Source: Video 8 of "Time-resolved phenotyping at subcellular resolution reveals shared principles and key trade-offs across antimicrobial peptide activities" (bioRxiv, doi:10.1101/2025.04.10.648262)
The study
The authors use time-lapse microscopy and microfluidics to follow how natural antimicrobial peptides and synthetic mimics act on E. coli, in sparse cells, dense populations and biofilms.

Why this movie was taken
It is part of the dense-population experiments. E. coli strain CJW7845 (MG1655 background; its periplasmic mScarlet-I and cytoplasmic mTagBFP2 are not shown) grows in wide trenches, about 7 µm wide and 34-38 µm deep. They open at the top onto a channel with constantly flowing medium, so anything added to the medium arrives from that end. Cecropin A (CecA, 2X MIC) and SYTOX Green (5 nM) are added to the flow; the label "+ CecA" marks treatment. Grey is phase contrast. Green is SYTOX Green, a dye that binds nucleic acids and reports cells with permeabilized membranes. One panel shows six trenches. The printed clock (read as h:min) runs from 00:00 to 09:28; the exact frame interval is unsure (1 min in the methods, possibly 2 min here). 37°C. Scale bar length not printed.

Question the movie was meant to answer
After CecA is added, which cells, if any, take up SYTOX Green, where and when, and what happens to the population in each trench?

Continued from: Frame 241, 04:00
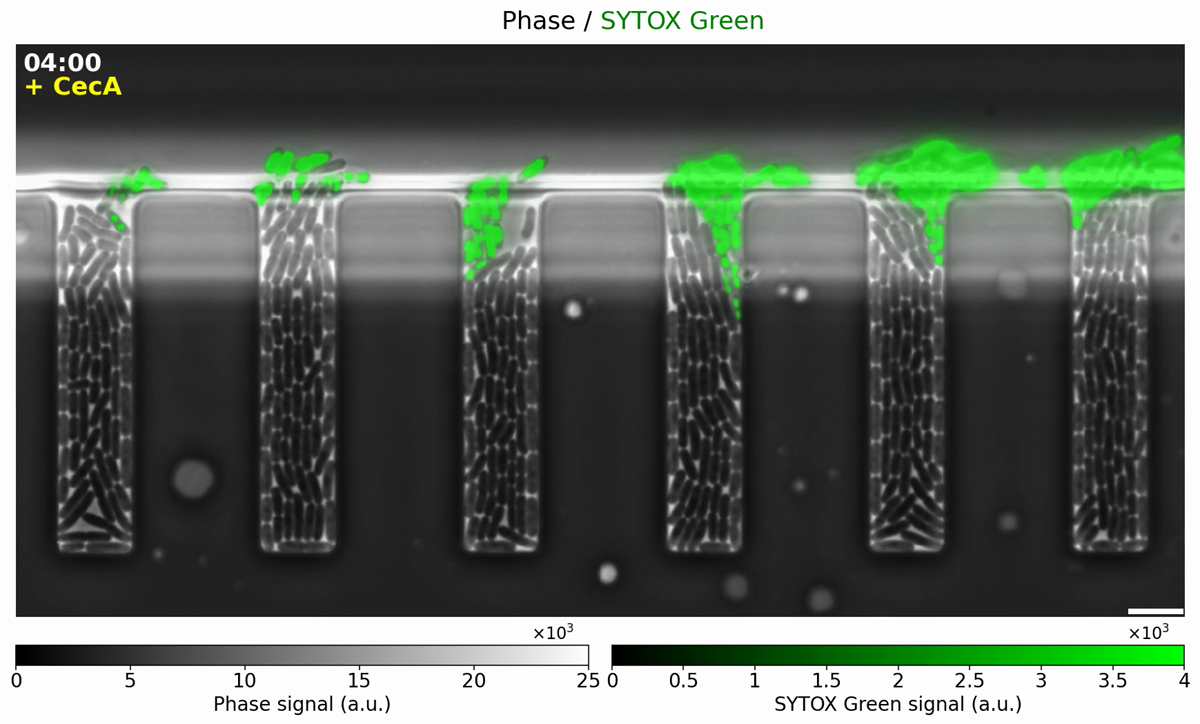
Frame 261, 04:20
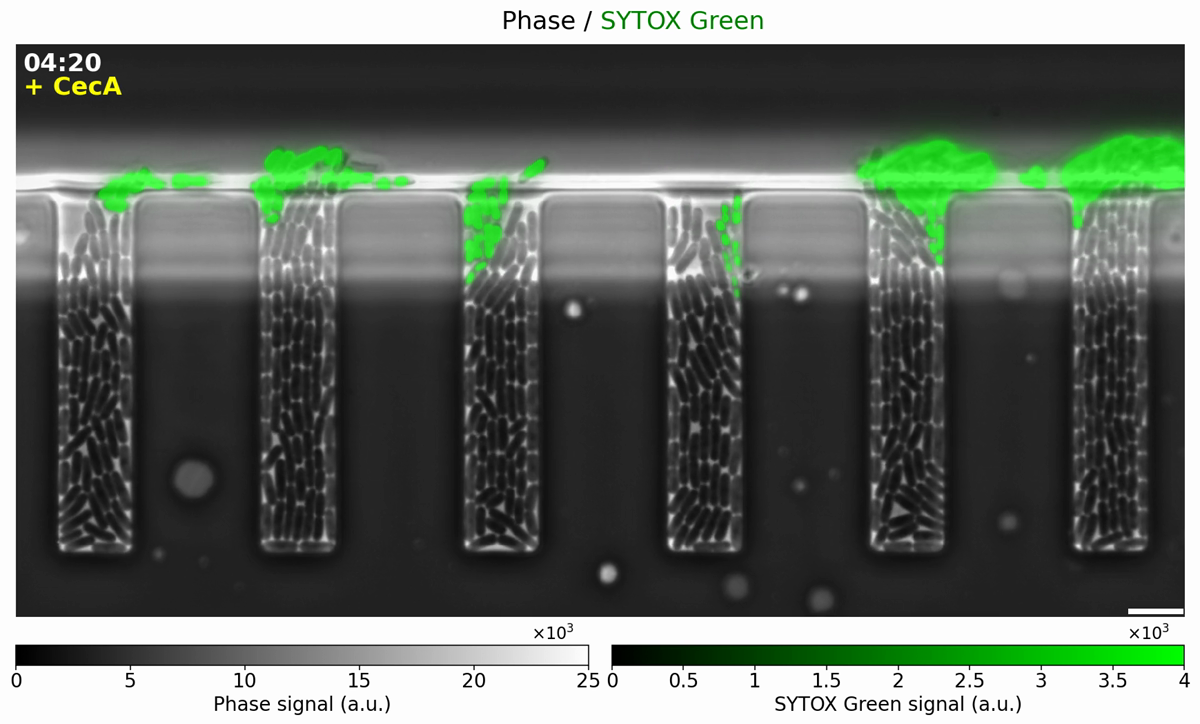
The caps are cycling: one breaks off while others are rebuilt from newly permeabilized cells. The fourth trench's dead mass holds until 04:17, with unstained rods squeezing past its free side. By 04:20 its channel portion and most of its inner wedge are gone. A thin SYTOX-positive strip stays along the wall, its inner tip shifted slightly outward. The mass therefore split internally, so cohesion between dead cells has limits, and wall adhesion or wedging by neighbours probably holds the remainder. Unstained front rods immediately loosen and tilt into the opened space, as expected when a plug releases growth pressure.

The first trench's new casualties gather into a clump at one side of the mouth by 04:07, then trail downstream along the lip. The second's cap also thickens, with stained cells now just inside the mouth. A pocket at the first trench's closed end fills by 04:10, consistent with continued deep growth. Deep cells everywhere remain phase-dark and unstained, so repeated cap loss has not yet let killing move inward.

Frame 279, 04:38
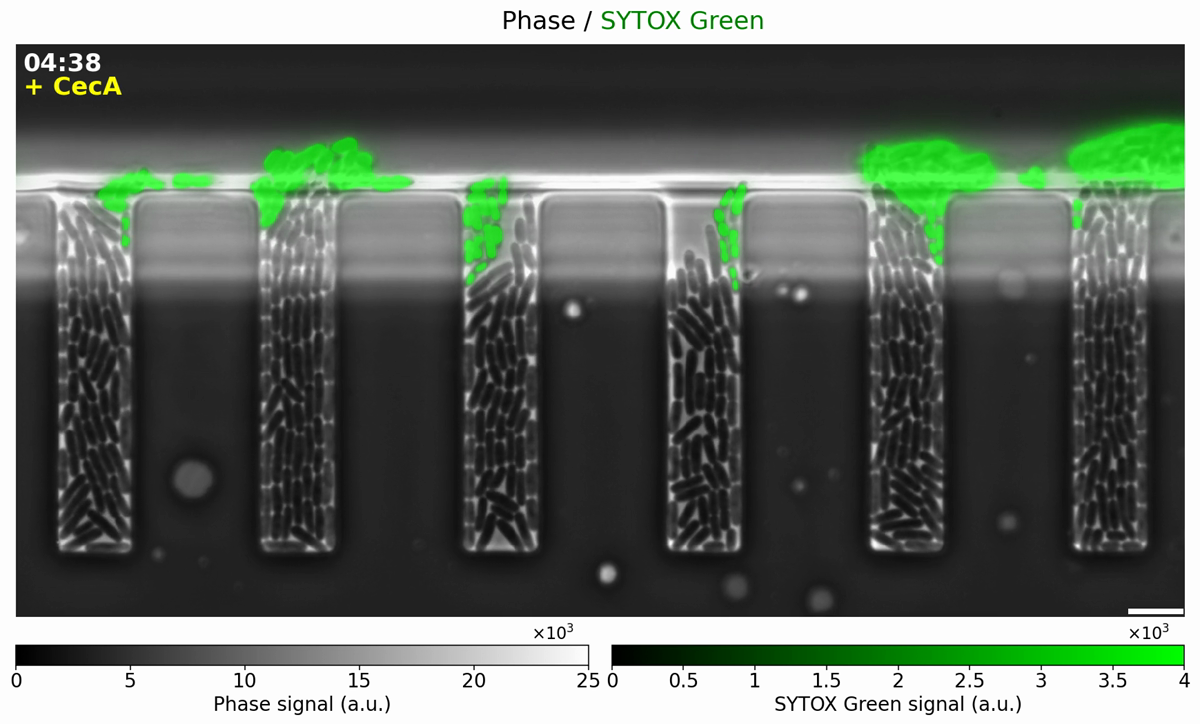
Losing its plug now costs the fourth colony intact cells, and the retreat is escape rather than visible killing. After its cap broke away, unstained front rods loosen, and most have left by 04:29 to 04:38, so the front recedes well inside the mouth. The remaining cells turn askew and spread apart deep into the trench, as expected when growth pressure is released, yet stay phase-dark and unstained. The stained wall strip keeps its place, reaching about 10 µm inside the mouth, so adhesion rather than wedging by neighbours probably holds it. Its stained area rises by about a fifth, perhaps because exposed neighbours are being permeabilized.

The first trench's front opens around 04:29, then refills with slanted rods by 04:35, while a few SYTOX-positive cells appear along the wall just inside its mouth. In the third, unstained cells again leave beside the fixed patch.

At the sixth mouth, emerging unstained rods lie sideways beneath the channel mass, which separates from its small wall remnant by 04:35, probably lifted by growth. The second's cap extends where unstained rods had protruded, consistent with exposure-dependent permeabilization.

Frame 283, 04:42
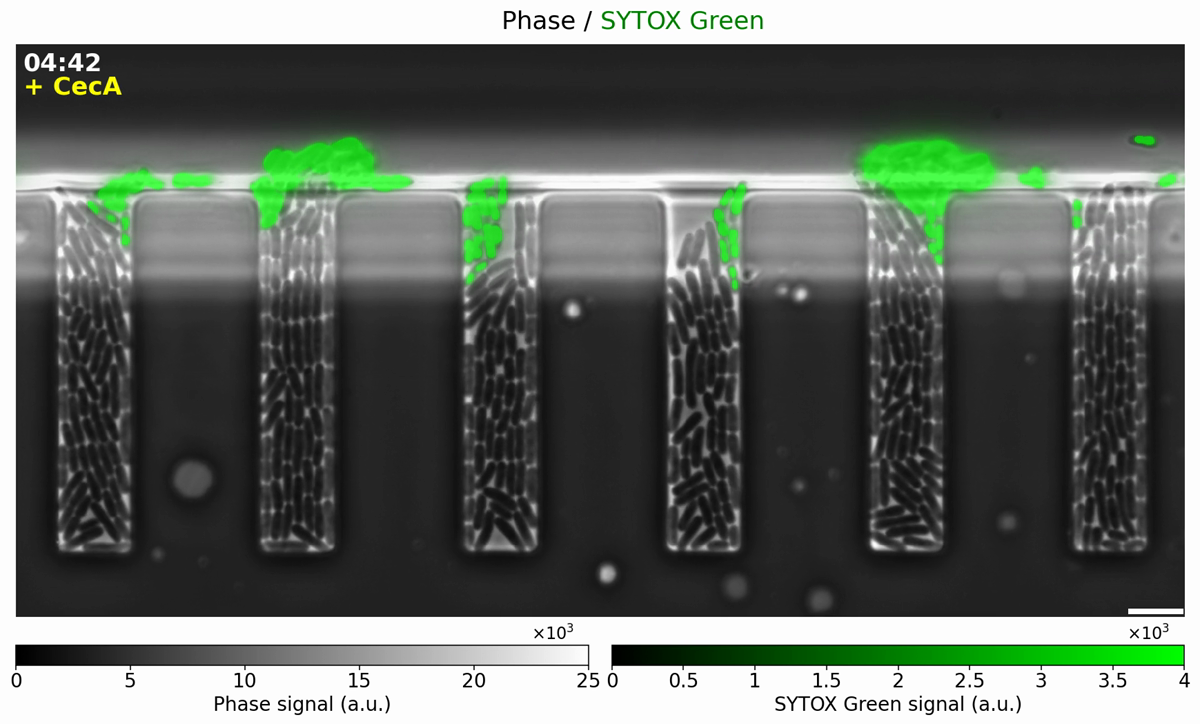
The sixth colony has now shed its dead cap, as growth from below and flow from outside overcame what held it. The channel mass shifts slightly downstream at 04:39 and is gone by 04:40, after it had already separated from its wall remnant. Such an abrupt, collective loss again suggests that dead cells hold to one another better than to the mouth. The two-cell wall remnant stays, and two SYTOX-positive cells hold their places in the flow, probably stuck to the device surface.

Most unstained rods lying beneath the mass leave with it or just after; one turns sideways at the lip before disappearing. Behind them, aligned unstained files still fill the mouth, without the retreat seen in the fourth trench. A cap is therefore not always needed to retain intact cells, although two minutes is early to judge.

In the first trench, staining extends to a few slanted cells inside the mouth, probably fresh casualties. The fourth colony's front has barely recovered, and deep cells everywhere remain unstained.

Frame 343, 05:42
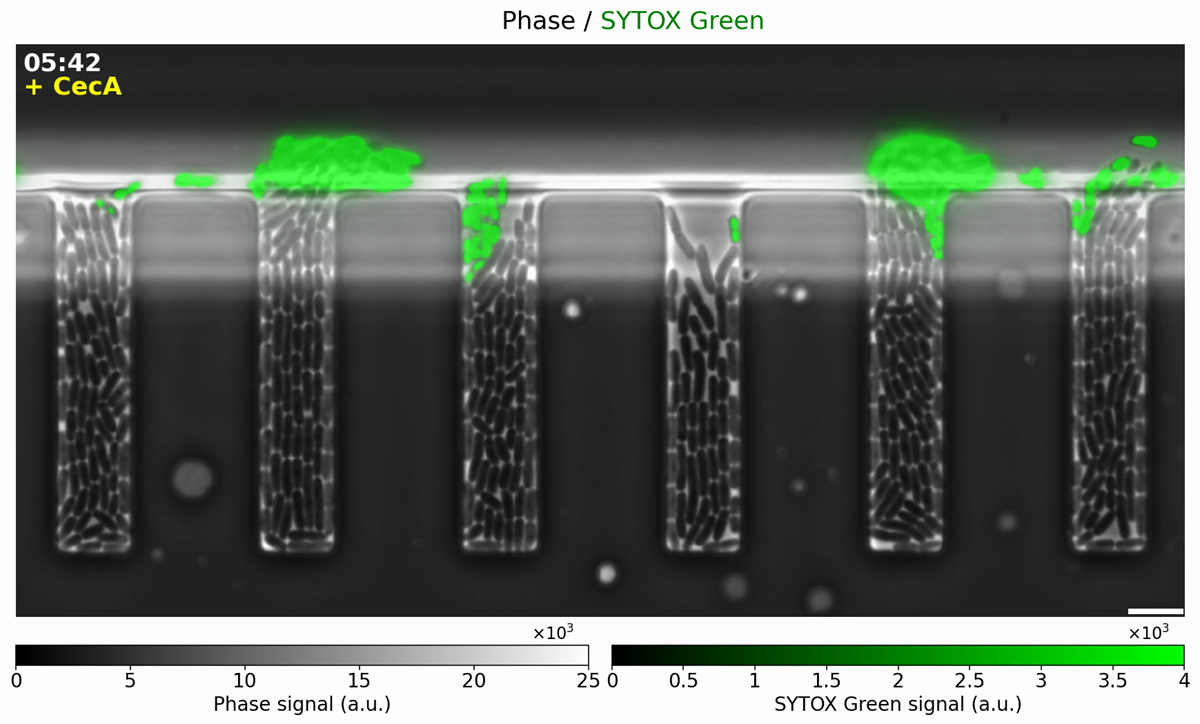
About five hours into CecA treatment, the dead caps still turn over while the interiors stay intact, but losing a cap has different consequences in different trenches. The first trench's SYTOX-positive clump thickens across much of the mouth by 05:02 to 05:22, then is shed almost whole at 05:29. Unstained rods fill the mouth behind it and stay through 05:42, so growth can replace escapees. The sixth colony's front does retreat by 05:02, correcting my early reading that it held without its cap. It then regrows, and by 05:42 a mix of stained and unstained rods protrudes as a new cap forms.

In the fourth trench, stained cells spread off the wall, then mostly leave between 05:22 and 05:42. Unstained front cells go too, leaving a loose, receded colony, so wall adhesion was only temporary.

In the second colony, rods well behind the mouth straighten into parallel files by about 05:32, while those against the cap's inner wedge stay tilted; at 05:41 the wedge is squeezed out. Files growing toward the exit probably supply the force, so the cells at the plug need not be aligned themselves. The third's patch and the fifth's cap persist.

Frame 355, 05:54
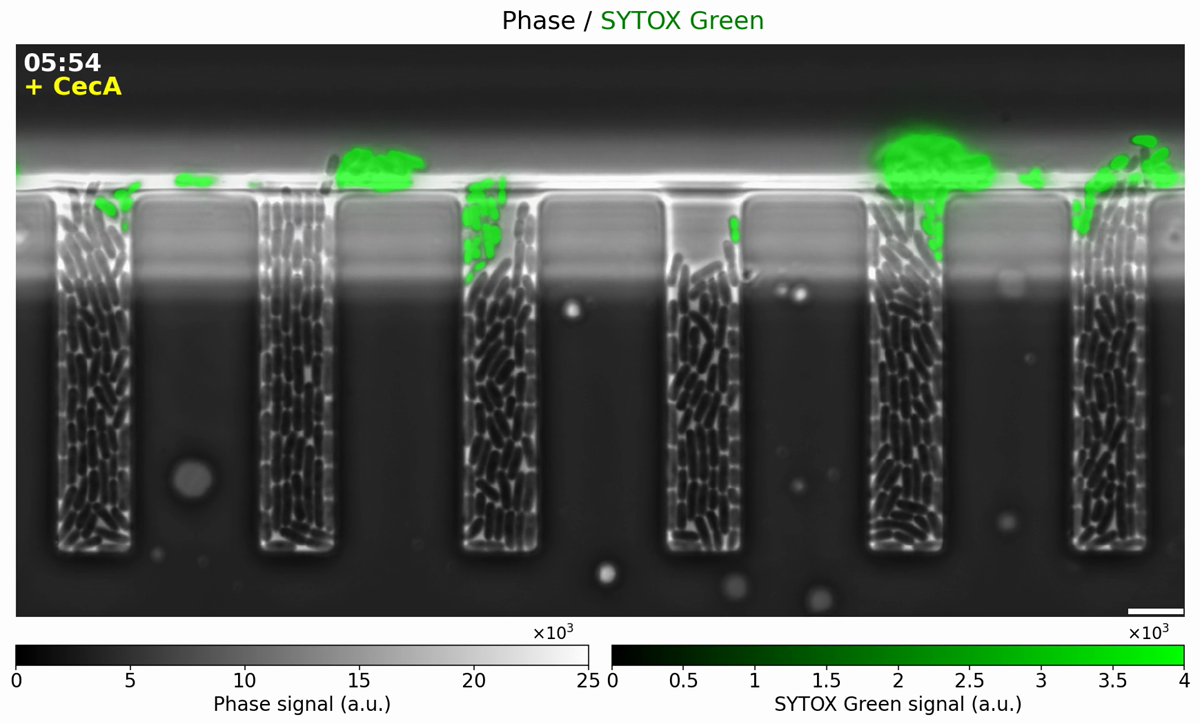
The second colony has broken its dead cap, and this cap failed in two parts. From 05:44 to 05:52, the tilted rods near the mouth line up into parallel files and unstained cells squeeze out along the cap's upstream edge, probably undermining it. Between 05:52 and 05:54 the portion over the mouth vanishes, while SYTOX-positive cells on the downstream lip remain, probably because they adhere to the device and the growing files do not push on them directly. The uncovered files still fill the mouth unstained, but two minutes is too short to judge their fate.

The fourth colony loses more unstained front cells by 05:46. The remaining rods then close many of the gaps behind a still-recessed front, consistent with growth or loose repacking, and they stay unstained beside the open mouth. Two stained cells cling to its wall.

At the first mouth, a few more cells stain along one side, probably fresh casualties. The third's patch and most of the fifth's cap hold, and deep cells remain unstained.

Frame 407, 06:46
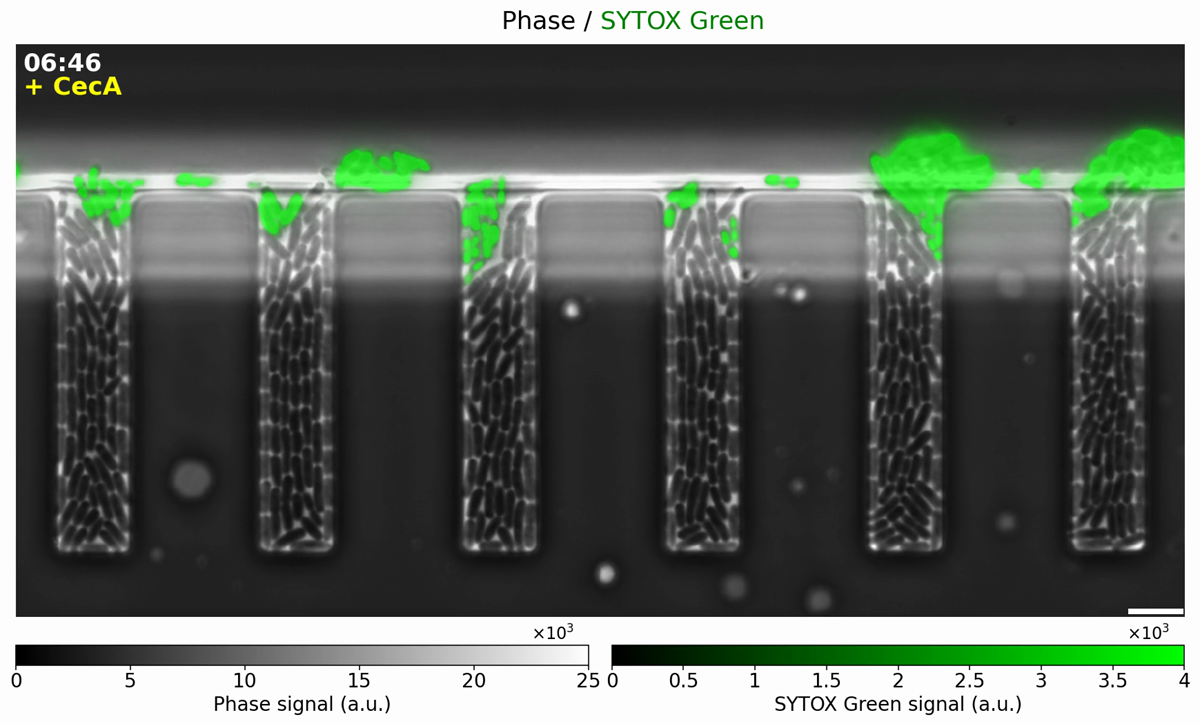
CecA is rebuilding the dead caps, and the second trench shows the fate of the cells uncovered there. Its parallel, unstained files splay by 06:03 and jumble by 06:11, then many front cells leave, so the mouth is partly open by 06:20, with the remaining rods lying crosswise. Alignment therefore did not secure the front. A SYTOX-positive cell appears at the wall by 06:11, about 17 minutes after cap loss, and a stained wedge has formed by 06:37. That lag resembles the first trench's, which fits gradual peptide build-up during exposure but still cannot isolate peptide capture. The old clump on the downstream lip stays, supporting adhesion to the device.

The fourth colony regrows to its mouth by about 06:20, so its interior remained productive, and cells then stain along both walls. Caps also spread across the first and sixth mouths and widen at the fifth, while the third's patch persists. Deep cells stay phase-dark and unstained more than six hours into treatment, so killing remains confined to the mouth.

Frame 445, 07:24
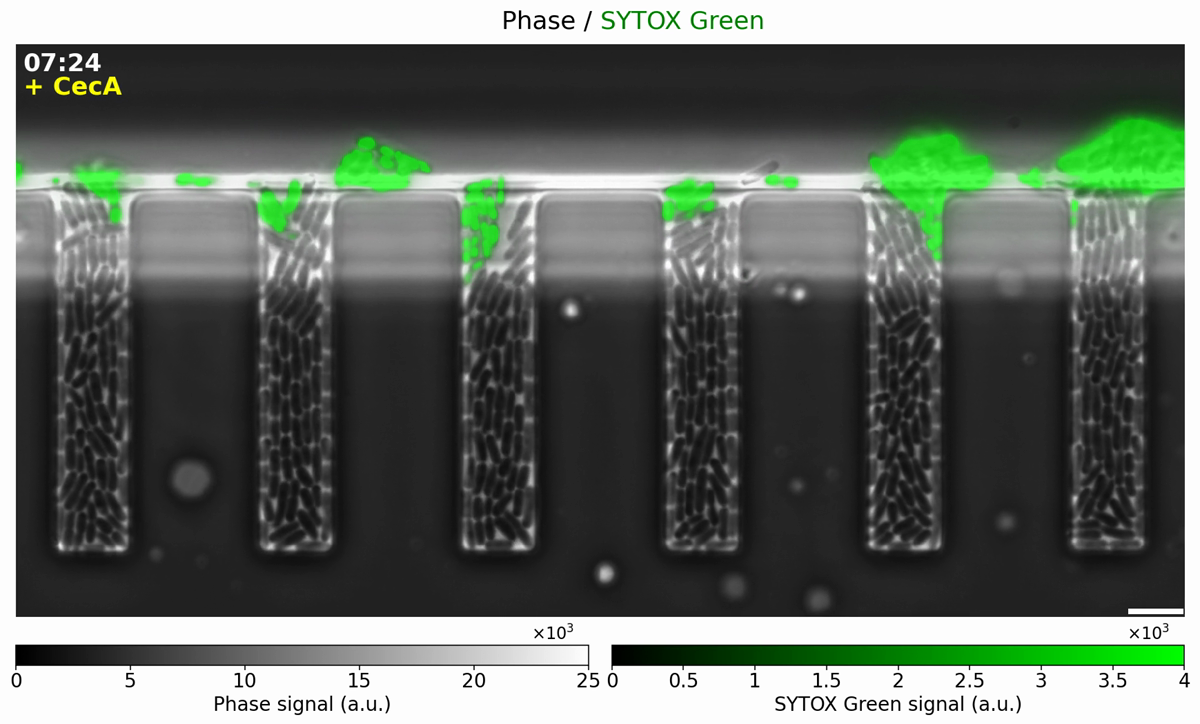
The intact sixth colony is clearing its mouth by growth, but this time the dead cap stays in place outside. As its rods line up into parallel files, the SYTOX-positive wedge is squeezed gradually outward between 06:46 and 07:11, leaving only a thin wall remnant. The expelled cells probably join the channel mass, which spreads upstream and still roofs the unstained files at 07:24. Expulsion from the trench and loss to the flow are therefore separate steps, the second depending on how well dead cells hold together and to the device.

In the fourth trench, the stained cells on the downstream wall persist until 07:05 and are gone by 07:11, while staining widens across the mouth, through fresh casualties, rearrangement or both. The unstained rods beneath then tilt, perhaps buckling against this partial plug.

The first trench's stained wedge also shrinks outward. The third's patch and fifth's cap barely move, and unstained cells thin out again beside the third's patch. Deep cells remain phase-dark and unstained.

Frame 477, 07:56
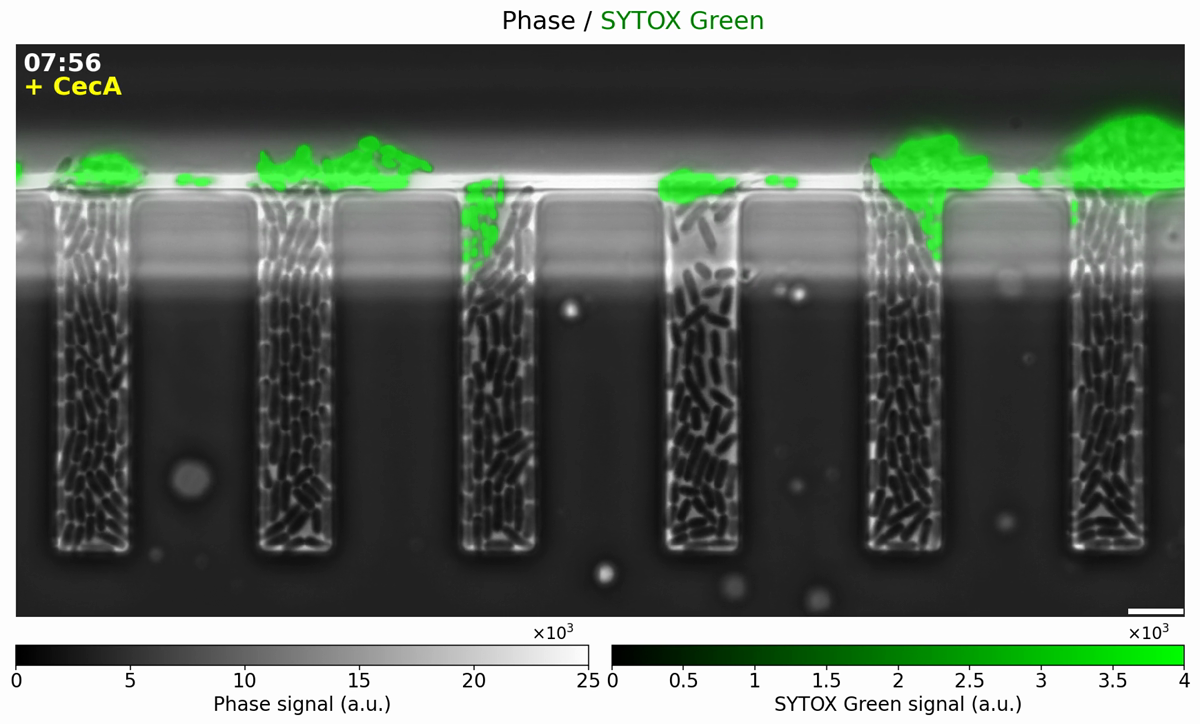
Growth pressure from the intact interiors drives three dead plugs out of their trenches, but only the fourth colony then loses its packing. Its SYTOX-positive plug holds until 07:45, and by 07:51 it lies flattened on the lip. Many unstained front cells have gone, and gaps separate rods down to the closed end. The remaining cells stay phase-dark and unstained, so escape fits better than lysis; sudden release of compression, perhaps with swimming, probably loosened the pack. Because the cap still spans the mouth, cells apparently slipped past it as it moved: a roof of dead cells need not seal the trench.

In the first trench the wedge moves out gradually, while in the second it stays until 07:51 and is outside by 07:56, joining the older lip clump. Both mouths fill with parallel, unstained files, so expulsion alone does not cause retreat. The third's gap refills beside its fixed patch, and the fifth and sixth caps persist. Deep cells remain unstained everywhere, even in the loosened fourth colony, where CecA may now penetrate more easily.

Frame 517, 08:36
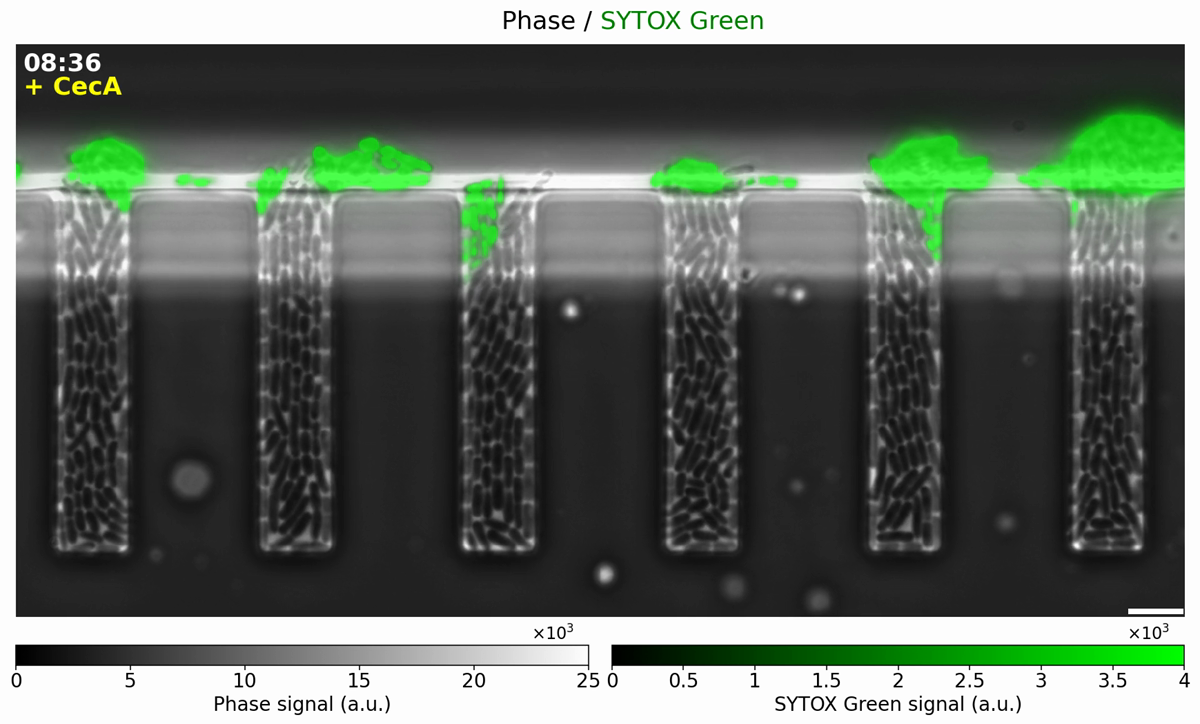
The fourth colony rebuilds from its intact interior, showing that its loosened cells were still able to grow. Its front lies well inside the mouth until 08:09, while SYTOX-positive cells sag inward from the cap, either slipping back or joined by newly stained stragglers. The unstained rods then close the gap, meet the cap by about 08:23 and push it back onto the lip by 08:36. Even its deep cells stay unstained, so any easier CecA entry while the pack was loose did not visibly permeabilize them.

In the second trench, the cap's upstream part breaks away at 07:57, about four minutes after its wedge was expelled. A few cells stain along the upstream wall by 08:06 to 08:09, and this patch thickens, while neighbouring files stay unstained and keep the mouth filled. Exposure may have begun before this loss, so the delay of about ten minutes is not a clean lag. A stained wedge also forms along one wall of the first mouth from about 08:16. The third's patch and the sixth's cap persist, while the fifth's wedge narrows slightly beside packed, unstained rods.

